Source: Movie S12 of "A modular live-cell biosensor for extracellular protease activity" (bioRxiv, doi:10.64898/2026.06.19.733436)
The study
The authors build a genetically encoded sensor for proteases acting outside the cell. It spans the plasma membrane, with mEGFP outside and FusionRed (FR) plus a nuclear localisation signal inside. It is designed so that cutting the outer site releases mEGFP; a second protease in the membrane, γ-secretase, can then free FR to enter the nucleus.

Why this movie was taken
It tests a version carrying the TGFα cleavage site, a candidate sensor for the cell-surface protease ADAM17, in HEK293T cells. Four conditions are shown, labelled site - pretreatment - stimulus: DMSO - DMSO (top left), DMSO - PMA (top right), DAPT - PMA (bottom left), TMI - PMA (bottom right). DMSO is the solvent control, PMA a known ADAM17 stimulus, DAPT a γ-secretase inhibitor and TMI an ADAM17 inhibitor. Pretreatment began 1 h before imaging; the stimulus was added at t = 0. Each condition has an overlay (mEGFP cyan, FR magenta), then mEGFP and FR alone in grey. Spinning-disk confocal; printed clock from -20 to 470 min, about 10 min per frame. Scale bars 10 µm.

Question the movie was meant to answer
Does the location or brightness of mEGFP and FR change over time, and does this differ among the four conditions?

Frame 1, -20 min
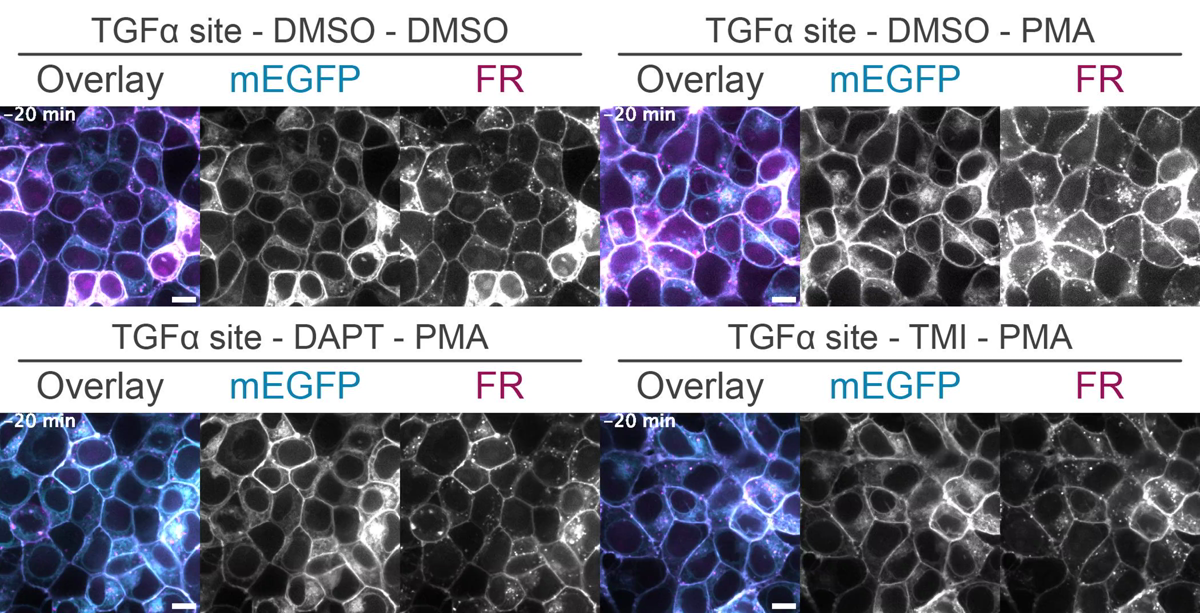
These HEK293T cells carry a sensor built like a shedding substrate. ADAM17, a membrane metalloprotease, should cut the TGFα-derived sequence just outside the cell and release mEGFP. The membrane stub left behind then becomes a substrate for γ-secretase, which cuts within the membrane and frees FR-NLS for nuclear import. PMA, known to activate protein kinase C, will test whether the first cut can be stimulated. TMI should block that cut and DAPT the second.

Twenty minutes before the stimulus, most sensor appears intact: mEGFP and FR together outline the cell borders in all four conditions. The mEGFP also marks nuclear rims and perinuclear membranes, consistent with new sensor in the ER and Golgi. FR-rich puncta with little mEGFP are probably endolysosomes, where acid or proteolysis removes mEGFP signal before FR. Expression varies widely between cells.

The sensor is not entirely silent. Many nuclei in the two DMSO-pretreated fields already hold FR, whereas most are darker under DAPT or TMI. That fits basal ADAM17-like shedding followed by γ-secretase cleavage, already reduced by the inhibitors, although differing expression between fields could contribute. The PMA response must therefore be judged against each field's own starting point.

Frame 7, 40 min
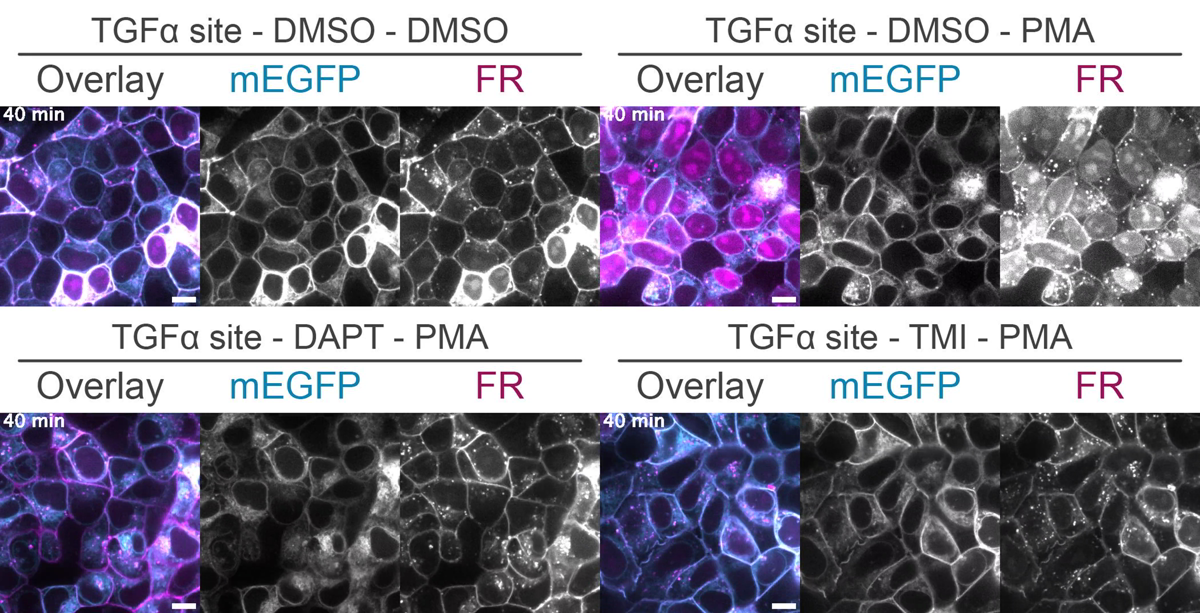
PMA has triggered both cuts within 40 min, and the inhibitors separate them. In the DMSO-PMA cells, nuclear FR changes little at 10 min, rises in a few cells by 20 min, and roughly doubles across the nuclei by 40 min as mEGFP thins at the borders. Freed FR-NLS is evidently being imported.

DAPT exposes the intermediate: from about 20 min the borders lose mEGFP but keep FR, and the nuclei stay dark. The mEGFP has been shed, while the stub, still carrying FR, waits uncut in the membrane. The perinuclear mEGFP that remains is probably sensor in the secretory pathway, out of reach of surface shedding.

Two DAPT cells also divide. Each rounds up and loses its mEGFP nuclear rim between -10 and 10 min, and daughters appear by 20-30 min with FR borders and little mEGFP. Division therefore breaks neither the shedding response nor the γ-secretase block.

With TMI, mEGFP and FR stay together at the borders and nuclei remain dark, so bleaching or PMA itself does not readily explain the loss. This fits ADAM17, although TMI may also inhibit related metalloproteases. Unstimulated cells show no comparable shift. The lag probably combines protein kinase C signalling, two cleavages and import.

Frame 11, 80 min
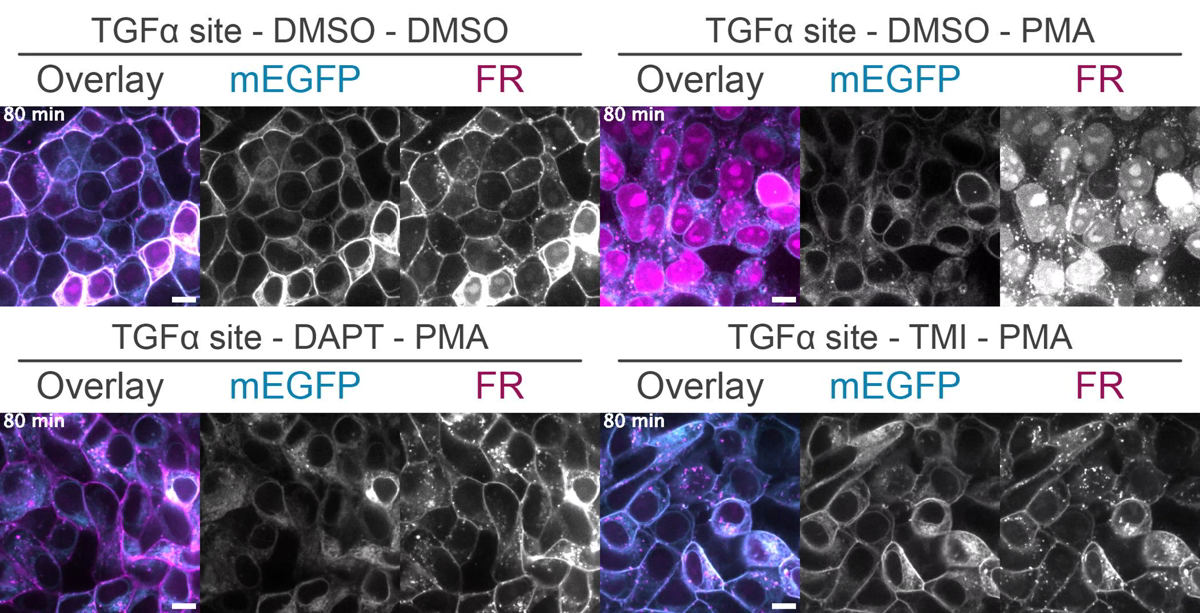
PMA-driven shedding is now nearly complete at the surface, and the second cut has kept pace. In DMSO-PMA cells, border mEGFP fades to traces by 80 min, including in brightly expressing cells that still had clear outlines at 40-60 min. Their nuclear FR reaches about two and a half times its starting level at 60-70 min and then stops rising, while border FR largely disappears, so little stub builds up. Most of the releasable sensor has evidently been used. FR is strongest in round intranuclear bodies, probably nucleoli, where clusters of basic residues can hold a protein through ribosomal RNA, as shown for L22 (PMC2668802); the basic NLS may act this way. Residual mEGFP is mainly at nuclear rims and perinuclear membranes. New sensor reaching the surface is probably cut soon after arrival.

DAPT cells keep the intermediate: mEGFP dims further, FR still outlines them, and nuclei stay dark. The stub is therefore fairly stable without γ-secretase.

TMI cells retain both markers at their borders, yet they shift and elongate more than the nearly static unstimulated cells, as DAPT-PMA cells also do. PMA probably still signals through protein kinase C, with TMI blocking shedding downstream.

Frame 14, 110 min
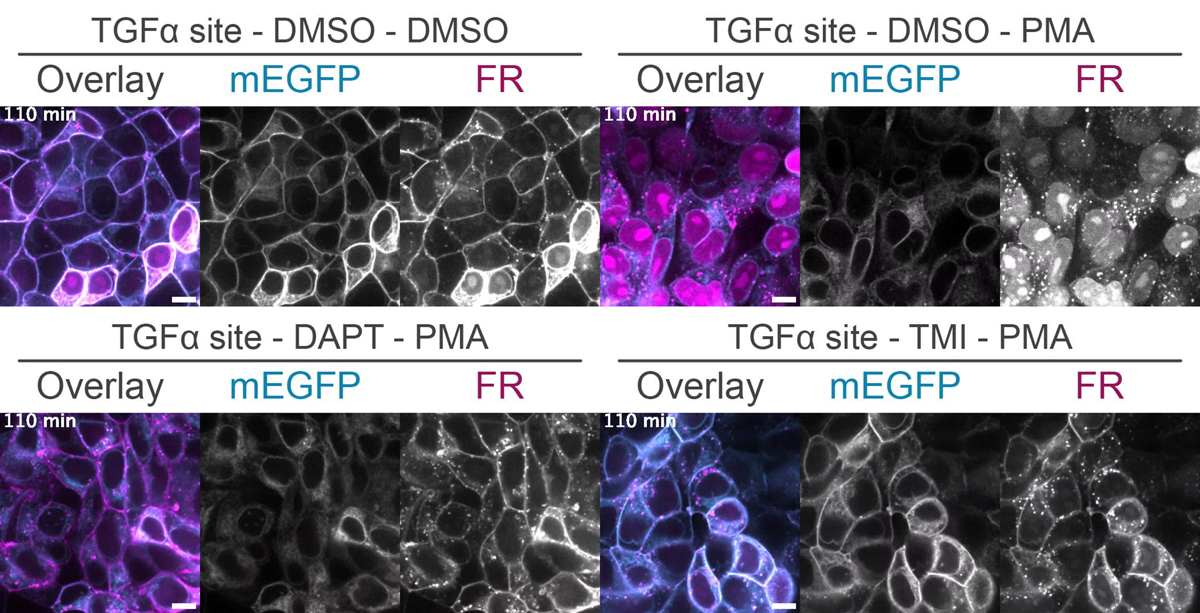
The PMA response has passed its peak, probably because the surface pool of sensor is spent. In DMSO-PMA cells, FR still fills nuclei and the nucleolus-like bodies, and exceeds FR in the surrounding cytoplasm, but nuclear FR has already fallen by about a quarter from its 60-70 min maximum. Border mEGFP remains almost absent. Import of newly freed FR is therefore no longer keeping up with loss, probably by turnover. Bleaching alone is unlikely, since nuclear FR in unstimulated cells holds steady. The mEGFP still at nuclear rims and perinuclear membranes fits continued synthesis in the ER.

DAPT cells still hold the cut stub: FR outlines them with little matching mEGFP, and nuclei stay dark. Their FR borders look more beaded by 110 min, perhaps as stub clusters or enters endosomes, though a focal shift could contribute.

TMI cells keep both markers at their borders even as they move and brighter neighbours crowd together, so shedding remains blocked despite this remodelling. Unstimulated cells barely change, so basal cleavage remains slow compared with the PMA response.

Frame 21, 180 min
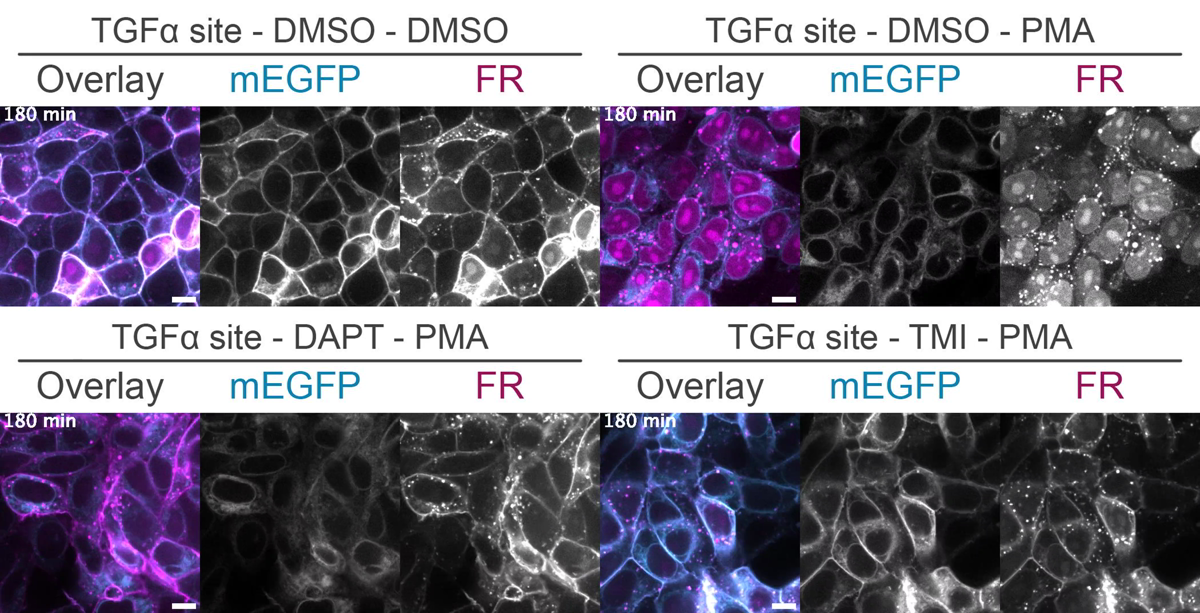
PMA's cleavage pattern now holds, while its effect on cell behaviour grows. Cells in all three PMA fields shift, crowd and change neighbours, whereas unstimulated cells largely keep their arrangement. Narrow gaps between DMSO-PMA cells and between TMI-PMA cells close, but by 180 min TMI cells also begin to draw away from a new open space. Because TMI and DAPT cells move too, this remodelling does not seem to need shedding of the sensor or γ-secretase cleavage. Protein kinase C acting on the cytoskeleton and adhesions is a likely cause.

Both blocks survive the movement. TMI cells carry mEGFP and FR together along their borders, including new contacts. DAPT cells keep FR-rich, mEGFP-poor borders and dark nuclei; the bright FR band between them probably reflects folded or overlapping membranes more than new stub.

In DMSO-PMA cells, FR remains more concentrated in nuclei than in cytoplasm, but nuclear FR keeps falling, to a third or more below its peak, and cytoplasmic FR puncta stand out more. FR turnover probably exceeds supply, since unstimulated nuclei show no such fall.

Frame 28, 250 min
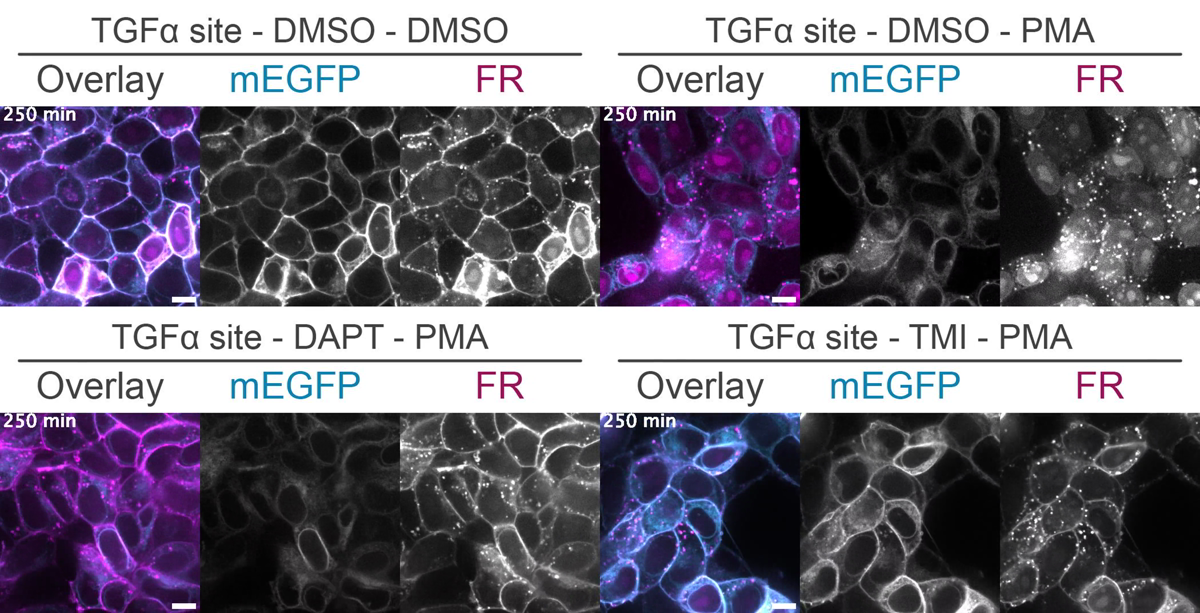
PMA-treated cells now remodel mainly by moving, while the cleavage pattern set in the first 80 min persists. TMI cells draw into a cluster and leave open space beside it, about 14% of the field by 250 min, so the closing of narrow gaps was only a passing phase. Thin processes spanning that space are probably retraction fibres. Unstimulated cells mostly keep their places.

In DMSO-PMA cells, nuclear FR has fallen back to about its starting level while FR puncta stay bright, strengthening the idea that FR turnover outpaces the supply of newly cut stub. The earlier cleavage still shows in where FR sits: many nuclei remain brighter than the cytoplasm around them, the reverse of the start. A cell with an intensely FR-filled nucleus moves in by 210-220 min and looks blurred and speckled by 250 min as it migrates. It arrived already bright, so it does not show renewed cleavage.

DAPT cells separate into distinct FR outlines as the bright band disperses, supporting membrane overlap rather than new stub. Their nuclei stay darker than the cytoplasm. TMI cells keep mEGFP at borders, though a few bright cells have faint nuclear FR, possibly residual cleavage.

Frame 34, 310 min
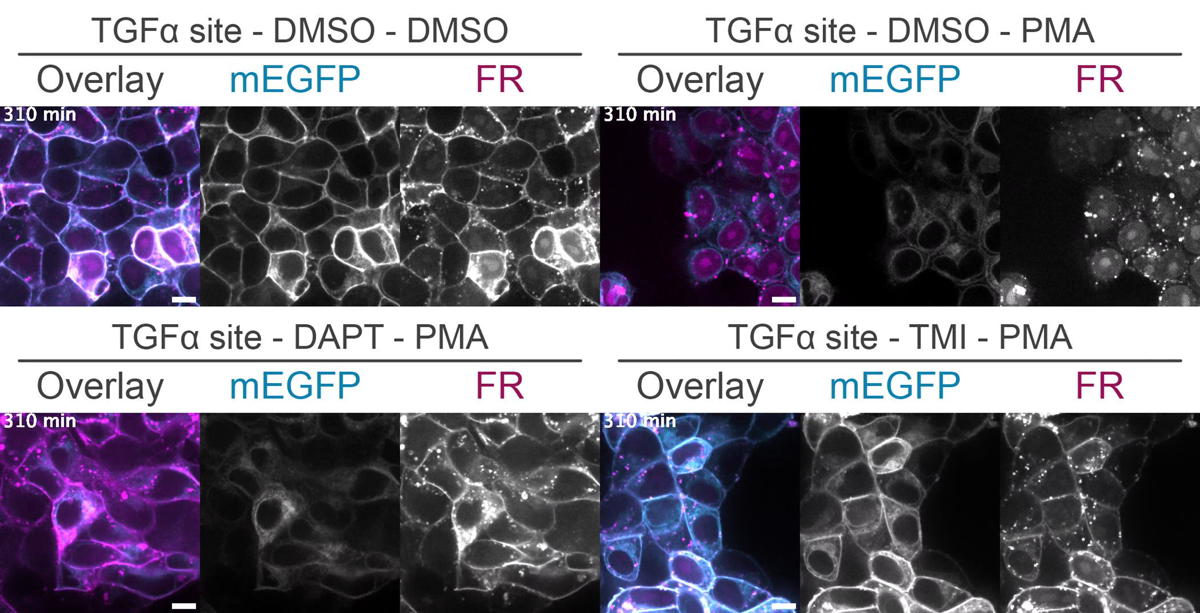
PMA-treated cells keep remodelling around the same cleavage pattern, while the freed FR runs down. DMSO-PMA cells retreat together from one side, leaving about a third of the field cell-free, and one cell loses contact with the group by 300 min. Their nuclear FR now lies below its starting level, yet nuclei and nucleolus-like bodies remain brighter than the cytoplasm, so FR is probably being lost from the whole cell more than exported. Weak mEGFP lingers at nuclear rims and perinuclear membranes. The intensely FR-filled cell moves out of the field by about 280 min; its departure does not mean FR was lost.

In one bright DAPT cell, mEGFP encircles the dark nucleus while FR marks a separate outer boundary, then the cell spreads into angular processes. This supports intact sensor in the ER and cut stub at the surface; its strong cytoplasmic FR may include internalised stub.

TMI cells retain mEGFP borders through crowding, without clear further nuclear FR build-up. Unstimulated cells rearrange slightly, and the brightest combine strong mEGFP borders with nuclear FR, consistent with slow basal cleavage of abundant sensor.

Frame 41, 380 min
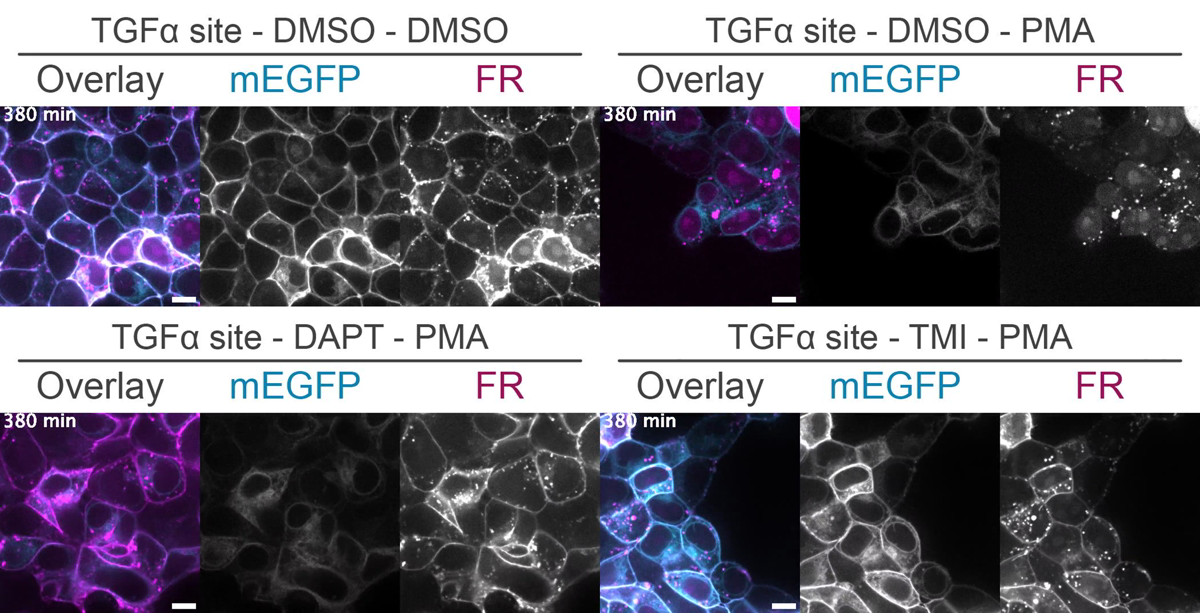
PMA-treated cells keep reshaping around the same cleavage pattern, so migration and sensor processing remain largely uncoupled. DMSO-PMA cells draw further back until the cell-free area covers half the field, and the detached cell leaves the field by 370 min. Their nuclear FR is weak, a third or more below its starting level and now only slightly above cytoplasmic FR. Against this, bright FR puncta between and beside the nuclei stand out, probably endolysosomal FR that outlasts the nuclear pool. The very bright FR object that appears at the field edge by 380 min has arrived from outside, so it is not evidence of new cleavage.

DAPT cells change from long, stacked shapes to more polygonal outlines by 360-370 min, with folded membrane between some of them. FR still traces these surfaces and nuclei stay darker than the cytoplasm, while mEGFP stays in a perinuclear network, fitting continued ER supply and surface shedding.

TMI cells keep mEGFP borders as they compact and round at the cluster's edge. Clustered FR puncta in some cells probably reflect ordinary sensor endocytosis, with mEGFP lost in lysosomes rather than shed. Unstimulated cells keep their joined borders with only minor shifts.

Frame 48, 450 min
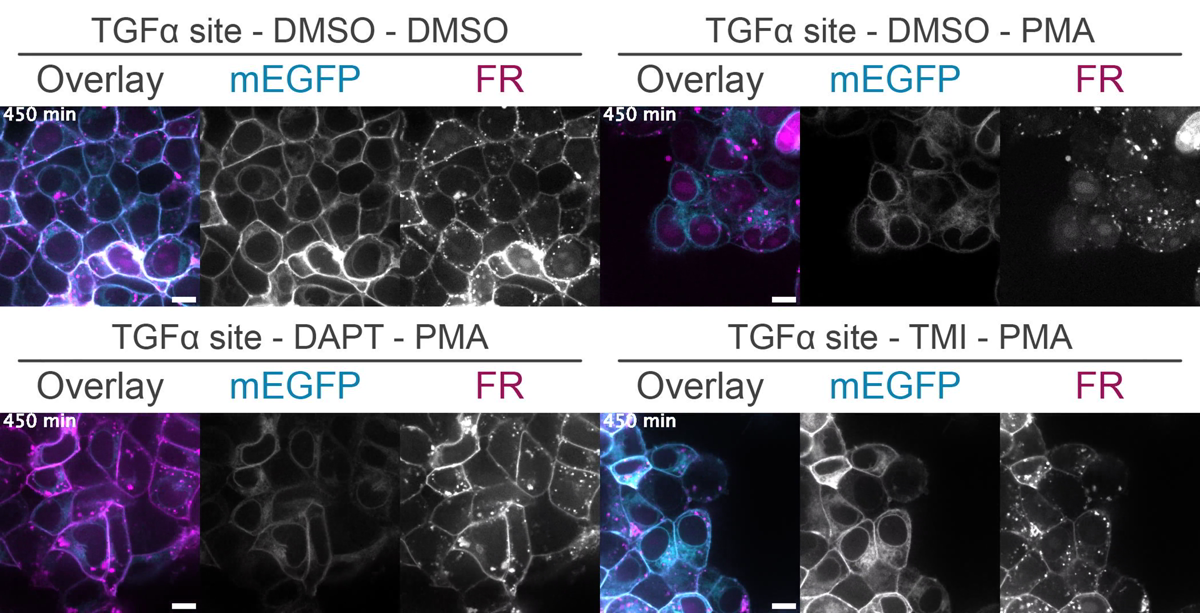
The inhibitor blocks outlast another round of PMA-driven reshaping. DMSO-PMA cells stop retreating and settle into a compact, rounded edge that pushes slightly back into the open area. Their nuclear FR falls to about half its starting level and is now close to cytoplasmic FR, so the nuclear record of the early cleavage is fading; FR puncta persist. Faint mEGFP begins to trace some outer cell edges.

In DAPT cells, folded membranes straighten into long, FR-rich contacts by 440-450 min, and nuclei stay dark. Faint mEGFP now follows several contacts, not just the longest. Two membranes seen edge-on could contribute, but shedding may also be waning: in HEK293 cells PMA makes mature ADAM17 disappear within hours, and shedding is lost by 6 h (PMC5059621). Newly delivered sensor might then stay intact, although mEGFP remains far below its starting level.

TMI cells round up at the cluster's edge but keep mEGFP borders and mostly dark nuclei. Unstimulated cells keep joined, double-marked borders, and their brightest cells squeeze past one another, showing that some movement needs no PMA. One of them rounds up at 400-430 min and loses its mEGFP nuclear rim, probably in mitosis.

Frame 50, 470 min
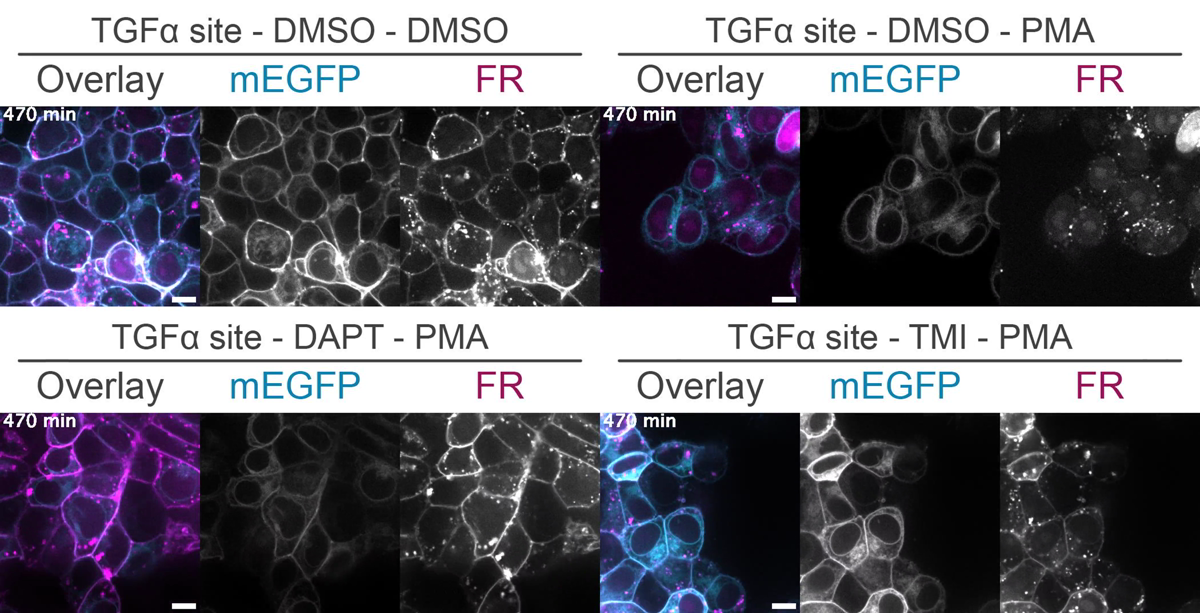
The inhibitor blocks persist to the end of the movie, with remodelling now mostly changing how membranes meet. In DAPT cells, two neighbouring contacts converge by 460 min and become one long, oblique FR-rich contact by 470 min, as the narrow cell profile between them disappears from this plane. The mEGFP on this contact stays faint, so membrane overlap can explain much of it. Other contacts also carry thin mEGFP lines, however, so a small recovery of intact surface sensor cannot be excluded. Nuclei remain dark, so γ-secretase still appears blocked.

DMSO-PMA cells keep weak nuclear FR and scattered puncta, with mEGFP around nuclei and as a fainter line at outer edges, again compatible with slight surface recovery. TMI cells reshape but retain strong mEGFP borders and mostly dark nuclei.

In one unstimulated cell, an mEGFP network replaces the clear nuclear void at 470 min beneath an intact, bright border, and its nuclear and nucleolus-like FR pattern becomes even. Nuclear-envelope breakdown at mitotic entry is the likelier reading, since a DAPT cell looked the same at 0 min and divided by 30 min. ER above the nucleus after a focal shift remains possible. It is not shedding.

